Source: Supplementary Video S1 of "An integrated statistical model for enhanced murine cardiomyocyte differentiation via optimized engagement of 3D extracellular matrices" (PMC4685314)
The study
The authors encapsulate single mouse induced pluripotent stem cells in soft 3D poly(ethylene glycol) hydrogels containing chosen mixtures of extracellular matrix proteins (collagen type I, laminin-111, fibronectin). They culture them without added soluble differentiation factors and use a statistical design to ask how the mixture affects differentiation into heart muscle cells.

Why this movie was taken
It is part of the functional tests of the cells after 21 days in the gels. Cells are loaded with Fluo-4 AM, a calcium dye (shown in grey, brighter when intracellular calcium rises), and filmed live at 37 °C by spinning disk confocal microscopy with a 20× objective. Recordings in this series were made at 15–30 frames per second for 30 to 120 s; the exact rate of this file is not given, and there is no printed clock or scale bar. Single panel. The caption does not say which gel this is: probably the mixture predicted by the statistical model, but possibly a comparison mixture or another control.

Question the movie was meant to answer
Does intracellular calcium change over time in these cells, and if so, where and with what time course?

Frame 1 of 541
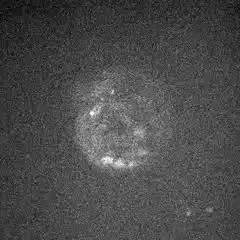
The subject is a rounded, multicellular colony that has probably grown from one or a few encapsulated mouse iPSCs over 21 days in soft PEG gel, with the matrix proteins as the only added differentiation cue. If some cells have become cardiomyocytes, known physiology predicts a rhythmic calcium cycle. Each action potential opens L-type channels, the entering calcium triggers ryanodine receptors to empty the sarcoplasmic reticulum, and SERCA and the sodium–calcium exchanger then clear the cytosol within a fraction of a second. Gap junctions would make coupled cells rise together. Fluo-4 tests for that cycle here, although calcium transients alone would not prove cardiac identity.

At this moment most of the colony gives a weak Fluo-4 signal, consistent with low resting calcium, while a row of cells or cell groups along one margin, a compact spot on the flank and a softer patch inside are brighter. These could be cells with raised calcium, but Fluo-4 is not ratiometric, so heavier dye loading, dye trapped in organelles or damaged cells would look the same. The dim interior may reflect poor dye penetration, light scattering or a cavity. Two small bright bodies lie apart in the gel, probably isolated cells or remnants. Whether any region is cycling calcium can be judged only from later frames.

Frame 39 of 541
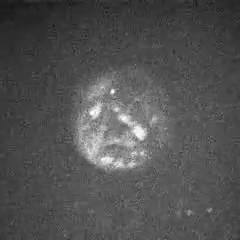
The colony is cycling calcium. Fluo-4 climbs across a connected set of cells within about two frames around frame 4–5, falls back towards rest by about frame 20, stays low until 33, then climbs again at 34–36. By frame 39 this second transient is already a little past its peak. The steep rise and slower fall are expected if stored calcium is released abruptly and then pumped back by SERCA and the exchanger. The rises lie about 31 frames apart, roughly one to two seconds at 15–30 frames per second.

The same cells respond both times: an oblique interior chain, a curved band, the flank cluster and part of the margin. Their near-simultaneous rise suggests gap-junction coupling, and the pattern fits spontaneously active cardiomyocytes without proving identity. The isolated bodies barely change, arguing against lamp flicker. A small spot above the flank lights up alone from about 15 to 26 while its neighbours recover, so it has its own cycle.

The earlier reading needs correcting: the bright marginal row changes little, so it probably reflects dye loading or sustained calcium, while much of the dim interior was loaded cells at rest.

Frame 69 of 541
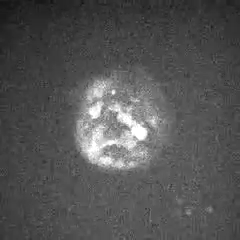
The colony completes its second calcium cycle, rests, and fires a third time. The active cells lose most of their Fluo-4 signal within five to ten frames after frame 39, probably through SERCA and exchanger clearance, stay near baseline through frame 64, then rise sharply at 67–68. The spacing of about 33 frames is close to the first interval (about one to two seconds at 15–30 frames per second), so a pacemaker-like mechanism, probably in the colony itself, is likely.

The interior chain, curved band, flank group and left-hand margin reach half their rise within about a frame of each other, which is consistent with coupling but hides where the wave begins. The third transient peaks at the same level as the second, although the brightest cells reach the display's limit.

On the flank, a compact spot stays bright at rest, so it probably holds trapped dye. The small spot above it brightens for about ten frames at a time, near 36–44, 46–57 and again from 63, so it cycles faster than the network. As the network fires, this spot and the marginal row shift by up to about 1% of the colony's width, a slight beat-locked movement that fits weak contraction.

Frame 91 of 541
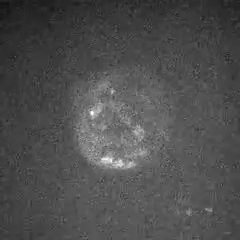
The active cells finish their third calcium transient and return to diastolic-like rest. Fluo-4 falls steeply at first: the curved band and left-hand margin lose most of their signal within four frames, roughly 0.13–0.27 s at 15–30 frames per second. It then tails off until about frame 80–84. This fast-then-slow decline is what SERCA and sodium–calcium exchanger removal would produce, although dye binding also slows the recorded fall. The slight movement that came with firing ends by about 71–72, while much of the calcium signal remains.

Recovery is uneven. The band and margin lose four fifths of their rise in about seven to eight frames, the interior chain in nine to ten, and the flank group in about twelve. The slower cells may have a larger calcium load, more dye or slower clearance; the chain's lower end also saturates at the peak, so a true difference in pumping is not shown.

No new network rise appears through frame 91, consistent with the earlier rhythm, yet the small spot above the flank brightens again at about 79–89 while its neighbours rest. The marginal row and flank spot stay bright at rest, probably from dye, but the flank spot is too near the display's limit to show whether it cycles.

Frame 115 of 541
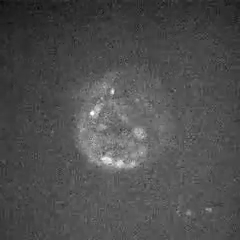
The colony fires a fourth time and has largely recovered, so its pacemaker is holding a steady rhythm. The active cells stay at rest through frame 99, and Fluo-4 then rises across the interior chain, curved band, flank group and left-hand margin by frame 101. Rises now fall about 31–33 frames apart, or about 27–58 per minute at 15–30 frames per second. A fainter patch beyond the chain also brightens, suggesting the coupled network reaches further.

Recovery repeats its earlier order: the band has mostly faded by frame 107 and the upper chain by about 111, with the flank group last. This recurrence points to a stable local difference, perhaps in calcium load, clearance or dye content. At 115 the group at the chain's lower end has lost nearly all its added signal; its remaining glow is its raised resting level, probably from dye.

The small spot above the flank brightens twice, at 98–109 with the network and again from 115 without it, so it still runs about two events per network beat. Around 101 this spot and the marginal row shift slightly, by up to about 1% of the colony's width, again fitting a weak twitch.

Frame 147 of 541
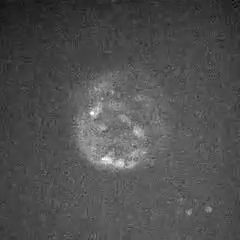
The colony rests, fires a fifth time and largely clears its calcium again. The active cells stay near baseline through frame 131 and rise at about 133, 33 frames after the fourth rise (roughly 1.1–2.2 s at 15–30 frames per second). The same cells are recruited, including the patch beyond the chain, so repeated recruitment favours a stable coupled network driven by a regular pacemaker.

Clearance again differs by region: the curved band has almost disappeared by 142–144, whereas the interior chain remains visible and still fades by 147. SERCA and the exchanger probably drive both declines, but greater dye content or calcium load could prolong the chain's signal. The group at the chain's lower end keeps a moderate glow throughout rest (frames 120–131), supporting a raised baseline there, probably from dye.

The small spot above the flank completes one event by 124 and starts another at about 131, two frames before the network. As the network fires, the spot moves about 1% of the colony's width towards the interior and the marginal row shifts about half as far; both return within about four frames. That brief beat-locked movement suggests weak contraction.

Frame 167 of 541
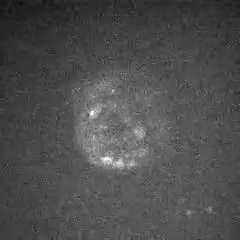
The coupled network finishes clearing its fifth calcium load and stays in diastolic-like rest. The upper part of the interior chain loses its remaining Fluo-4 signal by about frame 154, while the group at its lower end settles to a steady moderate glow, supporting an elevated baseline there. No sixth rise appears by 167, about 34 frames after the fifth began. Earlier cycles lasted 31–33 frames, so this pause is already slightly longer than any before it.

During this rest, the small spot above the flank completes another cycle of its own: it brightens from about 150, is strongest around 154–157 and fades by 164–167. This smooth course, with a width of roughly 0.4–0.8 s at 15–30 frames per second, resembles its earlier events. A local calcium transient in a cell, or part of one, poorly coupled to the network is plausible. The spot keeps its place while it brightens and the colony is still, so sideways movement does not explain it, although movement in depth is not excluded. Its neighbours do not follow, so the event does not visibly spread. The marginal row and flank spot remain near their resting brightness.

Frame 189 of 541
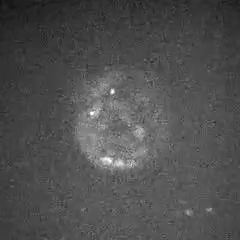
The colony fires for the sixth time, later than before, and clears its calcium again. The same chain, band, flank group and left-hand margin go from rest at frame 167 to strong Fluo-4 signal by 171, with the rise near 170. This cycle lasted about 37 frames, against 31–33 for the first four, so the pacemaker paused slightly longer; beat-to-beat variability is the simplest reading. The rise takes about two frames (0.07–0.13 s at 15–30 frames per second), as expected if an action potential triggers abrupt store release throughout a coupled network. The curved band loses most of its signal by 174–178, while the chain fades until about 185, repeating the regional difference in decline.

The small spot above the flank takes no part in the firing and brightens only from about 184, some 14 frames later. It had been quiet since about 163, a longer gap than earlier, so its own cycle has also lengthened. Having brightened before, during and after earlier firings, it shows no fixed delay, which favours a separate, weakly coupled oscillator.

As the network fires, the marginal row shifts by about half a percent of the colony's width and returns, consistent with a weak twitch.

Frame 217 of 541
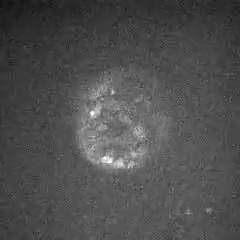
The coupled network fires a seventh time and returns almost to rest, with a cycle of about 32 frames, back within its early spacing after one longer pause. The cells remain at baseline through frame 198, rise near 202 and are strongly Fluo-4 bright at 203. Near this peak, the chain, curved band and left-hand margin form an almost continuous ring around a darker core, a layout that would give gap-junction coupling an unbroken path. The core could be non-cycling cells, a cavity or poorly loaded tissue. Calcium clearance follows its familiar order: the band is faint by 208, while the chain and flank group fade through 212–217.

The small spot above the flank fades by 198, is not bright at 203, returns at about 208 and dims again by 217. It now follows the network by about six frames, after about 14 in the previous cycle, so its delay is not fixed. A separate oscillator, now running at one event per network beat instead of about two, remains more likely than a direct response to the network.

The marginal row again shifts by about half a percent of the colony's width as the network fires and then returns, consistent with weak contraction.

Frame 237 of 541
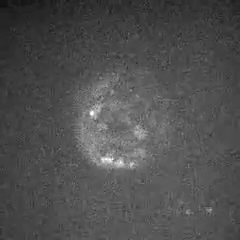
The coupled network stays in diastolic-like rest throughout, with its seventh calcium load cleared and no eighth release visible yet. By frame 220 the chain and flank group have lost nearly all of their remaining transient signal. From 224 to 237 only weak Fluo-4 remains across the curved band and left-hand margin, probably because SERCA and the exchanger are holding cytosolic calcium low while the pacemaker cells depolarise toward threshold, which this dye cannot show.

The seventh rise was seen at 203, so this cycle has already lasted at least 34 frames (roughly 1.1–2.3 s at 15–30 frames per second). That is at the long end of the earlier spacing but not yet evidence of slowing.

The small spot above the flank fades from 217 and is barely visible from 230, without a second event during rest. One brightening per recent network cycle, at a shortening delay, still fits a separate oscillator. The marginal row, flank spot and chain's lower end stay bright, again supporting an elevated baseline there.

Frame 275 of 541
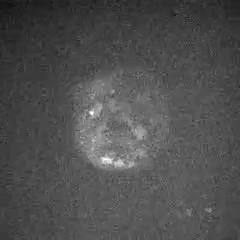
The coupled network fires an eighth time, later than usual, then clears its calcium and rests again. Fluo-4 is still at baseline at frame 237, rises near 240 and is strong by 243 across the interior chain, flank group, curved band and left-hand margin, with the patch beyond the chain also recruited. This firing came about 38 frames after the seventh. It is the second long pause in three cycles, the sixth firing having come 37 frames after the fifth, so the pacemaker may be slowing intermittently, although ordinary variability could do the same. Most of the signal is gone by 250, with the chain again lingering, and rest is reached by about 256. No ninth rise is evident by 275.

The small spot above the flank brightens twice in this one cycle, around 243–253 and again near 260–270 while the network is quiet, so the recent pattern of one brightening per cycle does not hold. This favours an uncoupled or weakly coupled oscillator.

As the network fires, the marginal row shifts by somewhat under 1% of the colony's width and settles back within a few frames, consistent with weak contraction.

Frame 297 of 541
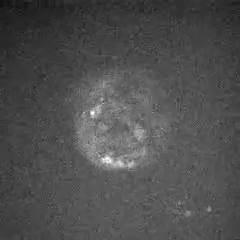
The coupled network fires a ninth time and returns to rest, and its pacemaker has lately been slightly slower. Fluo-4 rises from baseline at frame 275 to strong signal by 278 across the chain, flank group, curved band and left-hand margin, about 36 frames after the eighth rise. Three of the last four cycles have lasted 36–38 frames, against 31–33 for the first four. Mild slowing is therefore likely, though one recent cycle of 32 frames shows it is not uniform. Slower pacemaker depolarisation, light stress or calcium buffering by the dye could contribute; none is tested here.

Clearance keeps its regional order. By 282 the band has lost most of its signal while the chain persists as separate bright bodies, probably individual cells or small groups; the chain is faint by 290 and near rest by 293. The marginal row shifts slightly as the network fires, as at earlier beats, consistent with a weak twitch.

The small spot above the flank shows no event of its own in this interval. A different body, nearer the margin, brightens briefly at about 289–292 while the network is quiet, so local activity may not be confined to one site.

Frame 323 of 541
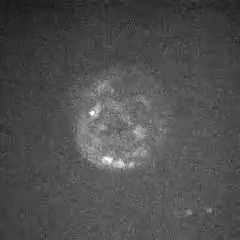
The coupled network fires a tenth time on its original schedule, so its pacemaker has varied from beat to beat or slowed only for a time. The cells rest through frame 306, rise near 308 and are strongly Fluo-4 bright by 309–310 across the chain, curved band, flank group, left-hand margin and the patch beyond the chain. This comes about 33 frames after the ninth rise, matching the early rhythm and weakening the case for lasting slowing. Clearance keeps its order: the band has largely faded by 314, while the chain still shows as separate bright bodies, is faint by 319 and is near rest at 323.

The small spot above the flank has been quiet since about 270. It switches on near 302, six frames before the network, and fades through 310–314. This brightening cannot be a delayed response to the network rise that follows it. Its variable lead and lag also make it an unlikely pacemaker, so a separate, irregular oscillator remains the best guess.

At 309–310, while still bright, the spot moves about 1% of the colony's width towards the interior and then back, and the marginal row shifts about two thirds as far. This beat-locked movement suggests weak contraction.

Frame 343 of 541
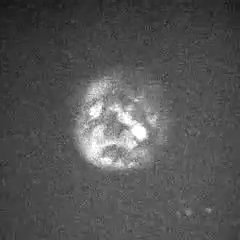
The coupled network finishes a long, quiet rest and fires an eleventh time. The chain, curved band and left-hand margin hold only weak Fluo-4 signal through frame 340, then all are bright at 343. The visible jump therefore takes no more than three frames (about 0.1–0.2 s at 15–30 frames per second), which suits abrupt store release triggered by an action potential. Because all regions appear together, the site of initiation stays hidden. The spacing from the tenth rise is about 33–34 frames, within the usual variation.

The group at the chain's lower end leaps from its moderate resting glow to the brightest signal in the colony, so it cycles on top of its raised baseline. The small spot above the flank shows no distinct event during this rest, in keeping with irregular activity.

The persistent flank spot loses its sharp definition at 343, most simply because the flank cells around it become as bright as it is. The marginal row, meanwhile, shifts by about half a percent of the colony's width, as at earlier firings, which fits a weak twitch.

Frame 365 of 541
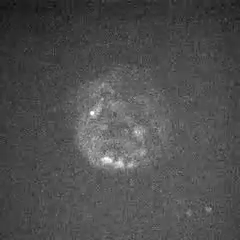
The coupled network clears its eleventh calcium release and settles into rest, with no twelfth firing by 365, 22 frames after the rise was seen. The curved band and left-hand margin lose most of their Fluo-4 signal by 347, as does the patch beyond the chain, whereas the chain and flank group are still distinct at 350. By 354–358 the transient is nearly gone, about 0.4–1.0 s after the bright frame at 15–30 frames per second. The group at the chain's lower end falls steeply from its peak, then holds its moderate glow, so its cells remove the added calcium while the raised baseline, probably from dye, remains.

The flank spot emerges gradually as the signal around it fades, which fits masking by the active flank cells rather than a shift out of focus. The marginal row is back in its resting position within a few frames of firing, well before calcium has cleared; in cardiomyocytes derived from human iPSCs, too, movement ends sooner than the longer calcium tail [PMC5754453]. The small spot above the flank shows at most a faint signal, so its activity remains irregular.

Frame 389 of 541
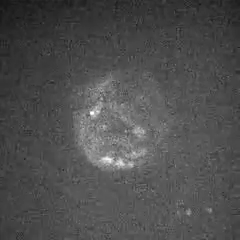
The coupled network fires a twelfth time and clears its calcium almost to rest, and this time the release is caught as it begins. At frame 373 Fluo-4 is slightly raised in the chain, the curved band, the left-hand margin and the group at the chain's lower end together, and one frame later most are near their peak. The upper chain trails the rest by about a frame. A faint rise in every region at once favours fast gap-junction spread over a slow wave from one edge, although compression could blend neighbouring frames. The rise comes about 32 frames after the eleventh, so the rhythm holds. The band has largely faded by 381, while the chain persists, fades by 385 and is near rest at 389.

The small spot above the flank brightens from about 368, after a silence of more than 50 frames, and dims by 377 just after the network peaks. It also led the tenth firing, but showed no distinct event before the eleventh, so it is still an unlikely pacemaker. As the network fires, the spot and the marginal row shift by around half to one percent of the colony's width and return, consistent with weak contraction.

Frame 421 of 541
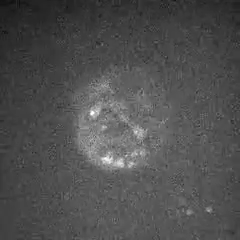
The coupled network rests, fires a thirteenth time and clears most of its calcium again, so the pacemaker still holds its rhythm. The cells stay near baseline through frame 405, and by 410 Fluo-4 is strong across the chain, curved band, flank group, left-hand margin and the patch beyond the chain. This comes about 32 frames after the twelfth rise. The thirteen firings average roughly 33–34 frames per cycle, which argues against lasting slowing. The strong, wide response after so many cycles suggests that SERCA refills the stores between beats, without obvious exhaustion or dye loss. The band has mostly faded by 416, while the chain and flank group linger and approach rest at 421.

The small spot above the flank brightens from 394, is strongest near 397 and fades by about 403–405, before the network fires. Its neighbours stay quiet, so this event does not visibly spread, again making it an unlikely pacemaker. The marginal row shifts slightly as the network fires, by just over half a percent of the colony's width, and returns, consistent with a weak twitch.

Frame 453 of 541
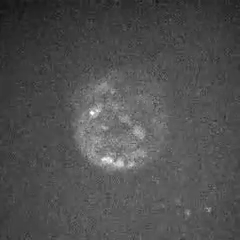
The coupled network rests, fires a fourteenth time and clears its calcium nearly to baseline. Its cells are quiet through frame 437, and by 442 Fluo-4 is strong in the chain, curved band, flank group and left-hand margin, with the patch beyond the chain recruited again. The rise comes about 32–33 frames after the thirteenth, so the rhythm holds. SERCA and the exchanger probably drive the decline: the band has mostly faded by 448, while the chain and the group at its lower end linger before settling towards rest by 453.

The small spot above the flank is absent at 432, sharply bright at 437 while the network is quiet, weaker at 442 and gone by 448. Its last three events, starting near 368, 394 and 433, each preceded a network firing, but by unequal leads of about 5–12 frames and at uneven spacings of 26 and 39. Weak, intermittent coupling is possible, but chance would do as well, and its absence before the eleventh firing argues against a required pacemaker.

At 439 the bright spot moves about 1% of the colony's width towards the interior and returns by 441, while the marginal row also shifts. This is consistent with weak contraction.

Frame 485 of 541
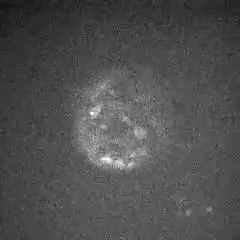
The coupled network rests, fires a fifteenth time and clears most of its calcium again, so the pacemaker keeps its rhythm. Its cells stay near baseline through frame 469. By 474 Fluo-4 is strong in the chain, curved band, flank group and left-hand margin, with the patch beyond the chain recruited, about 32 frames after the fourteenth rise. The fifteen firings still average about 33 frames per cycle, so neither rate nor recruitment shows lasting decline. By 480 the band has almost vanished while the chain lingers, nearing rest at 485.

The small spot above the flank shows no distinct event before this firing, only a faint glow at 474 that may belong to the network's own transient. This weakens the case for intermittent coupling and again argues against a required pacemaker.

A small interior body remains visible at 480–485, as it did at 453 after the previous firing. It rises with the network and then fades over some twenty frames, so it is probably a cycling cell or group with slow clearance. The marginal row's shift at this firing is small, about a third of a percent of the colony's width, but again in time with the beat.

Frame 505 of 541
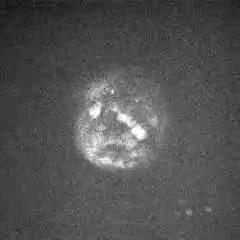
The coupled network rests, fires a sixteenth time and has begun to clear its calcium. Its cells stay near baseline through frame 498. Fluo-4 is strong by 502 across the chain, curved band, flank group, left-hand margin and the patch beyond the chain, a rise within four frames. It comes about 31 frames after the fifteenth, so the pacemaker shows no sign of tiring. By 505 the band and margin are already dimming while the chain and the group at its lower end stay bright, repeating the regional order of decline.

The small spot above the flank is absent at 492, appears at 494–495, peaks near 498 while the network is quiet, and fades from 502. It leads again after missing the previous firing, which fits weak or intermittent coupling, or chance, better than a required pacemaker.

The small interior body fades by 488 and is bright again at 505, in step with the network, supporting slow clearance in a cycling cell. At 502–503 the small spot moves about 1% of the colony's width towards the interior, and the marginal row shifts almost as far, before both return. This brief movement fits weak contraction.

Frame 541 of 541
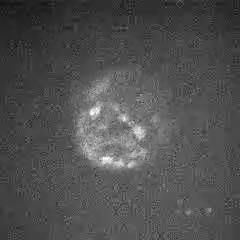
The coupled network clears its sixteenth calcium release, rests, and fires a seventeenth time before the movie ends. Most of the transient has gone by frame 511, and the cells are quiet through 529. At 535 Fluo-4 is strong across the chain, curved band, flank group, left-hand margin and the patch beyond the chain, about 33 frames after the previous rise. By 541 the band has largely faded while the chain lingers, so regional recovery keeps its order.

The small spot above the flank decays slowly, is still faint at 511–517, and shows no distinct event before this firing. The network therefore does not appear to need it as a pacemaker. The spot itself has slowed: it brightened nine times by about frame 165 but only nine times in the remaining 375 frames, while the network kept its pace.

Overall, seventeen firings average about 33 frames per cycle (27–54 per minute at 15–30 frames per second), without lasting loss of rate or recruitment. Each well-recorded firing brings a movement of about 1% of the colony's width or less. Synchronous store release in gap-junction-coupled, weakly contracting cardiomyocytes is the likeliest explanation, but this movie does not prove cardiac identity.

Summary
A colony grown from encapsulated mouse iPSCs repeatedly releases and clears calcium. Fluo-4 rises near frame 4 and then about every 33 frames (range 31–38), giving seventeen transients, the last near 534. At 15–30 frames per second, the mean period is about 1.1–2.2 s (27–54 per minute), within rates reported for mouse iPSC-derived cardiomyocytes [PMC7169008]. The interior chain, curved band, flank group and left-hand margin rise in about two frames and reach half-height within about one frame of each other. In cardiomyocytes, a pacemaker potential spreads through gap junctions, L-type calcium entry triggers ryanodine receptor release, and SERCA and the sodium–calcium exchanger restore rest. That machinery probably acts here, although it was not tested.

The band loses four fifths of its rise in about six to seven frames, the left-hand margin in seven to eight, the chain in about nine and the flank group in about eleven. Peaks and recruitment persist throughout, suggesting that stores refill between releases. The isolated bodies stay steady, arguing against illumination flicker; the marginal row rises only weakly, and the flank spot is too bright to judge.

Each firing also brings a tiny movement. The marginal row shifts by about half a percent of the colony's width, and the small spot above the flank, when bright enough to follow, usually moves about 1%. The movement peaks with calcium and ends within about four frames, while calcium is still clearing. Weak contraction is the simplest explanation.

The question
Yes: intracellular calcium changes over time, and the movie shows this clearly. Frames 340–343 capture an abrupt rise, 347–358 its clearance, and the kymograph all seventeen repeats. The changes are regional, involving the chain, curved band, flank group, left-hand margin and a fainter patch beyond the chain. Each rises fast, decays more slowly and rests before the next.

The absolute time course is answered only partly, because the frame rate is unknown, Fluo-4 is not ratiometric and bright peaks saturate, especially at the chain's lower end. Cardiac identity and the effect of the matrix mixture are not answered: the synchronous cycle and beat-locked movement fit cardiomyocytes, but the gel is unidentified and no matched comparison is shown.

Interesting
1. The rhythm drifts temporarily. Intervals lengthen to about 36–38 frames in three of the four cycles between frames 133 and 276, then return to 31–34. I am fairly sure of the timing, but not the cause: pacemaker variability, temperature or light are possible. Longer, timestamped recordings at several light doses, with pacemaker-current or ryanodine receptor blockers, could separate these.

2. The chain and flank group consistently clear later than the band, and the upper chain also rises about half a frame later. The order is very likely real, but slower SERCA or exchanger activity is only one explanation; greater calcium load, dye content or, at the chain's lower end, saturation could mimic it. Ratiometric calcium imaging, caffeine pulses and SERCA staining would test this.

3. The small spot above the flank runs its own cycle of eighteen brightenings, each about ten frames wide. It starts at roughly two per network beat and slows to about one every 40 frames or longer, while the network keeps its pace. Its timing shows no fixed relation to the beat, so it may be a weakly coupled cell and is probably not a required pacemaker. It keeps its place between firings, so sideways movement does not explain it, but movement in depth is not excluded. Fast volumetric voltage and calcium imaging, connexin-43 staining, gap-junction block and ablation of the spot could decide.

4. The twitch is small and much shorter than the calcium signal. Fluo-4 itself weakens contraction in a dose-dependent way in adult and human iPSC-derived cardiomyocytes [PMC10659987], and few contractile cells or surrounding gel could also limit movement. Brightfield recordings with and without dye, and a myosin inhibitor, would test this.

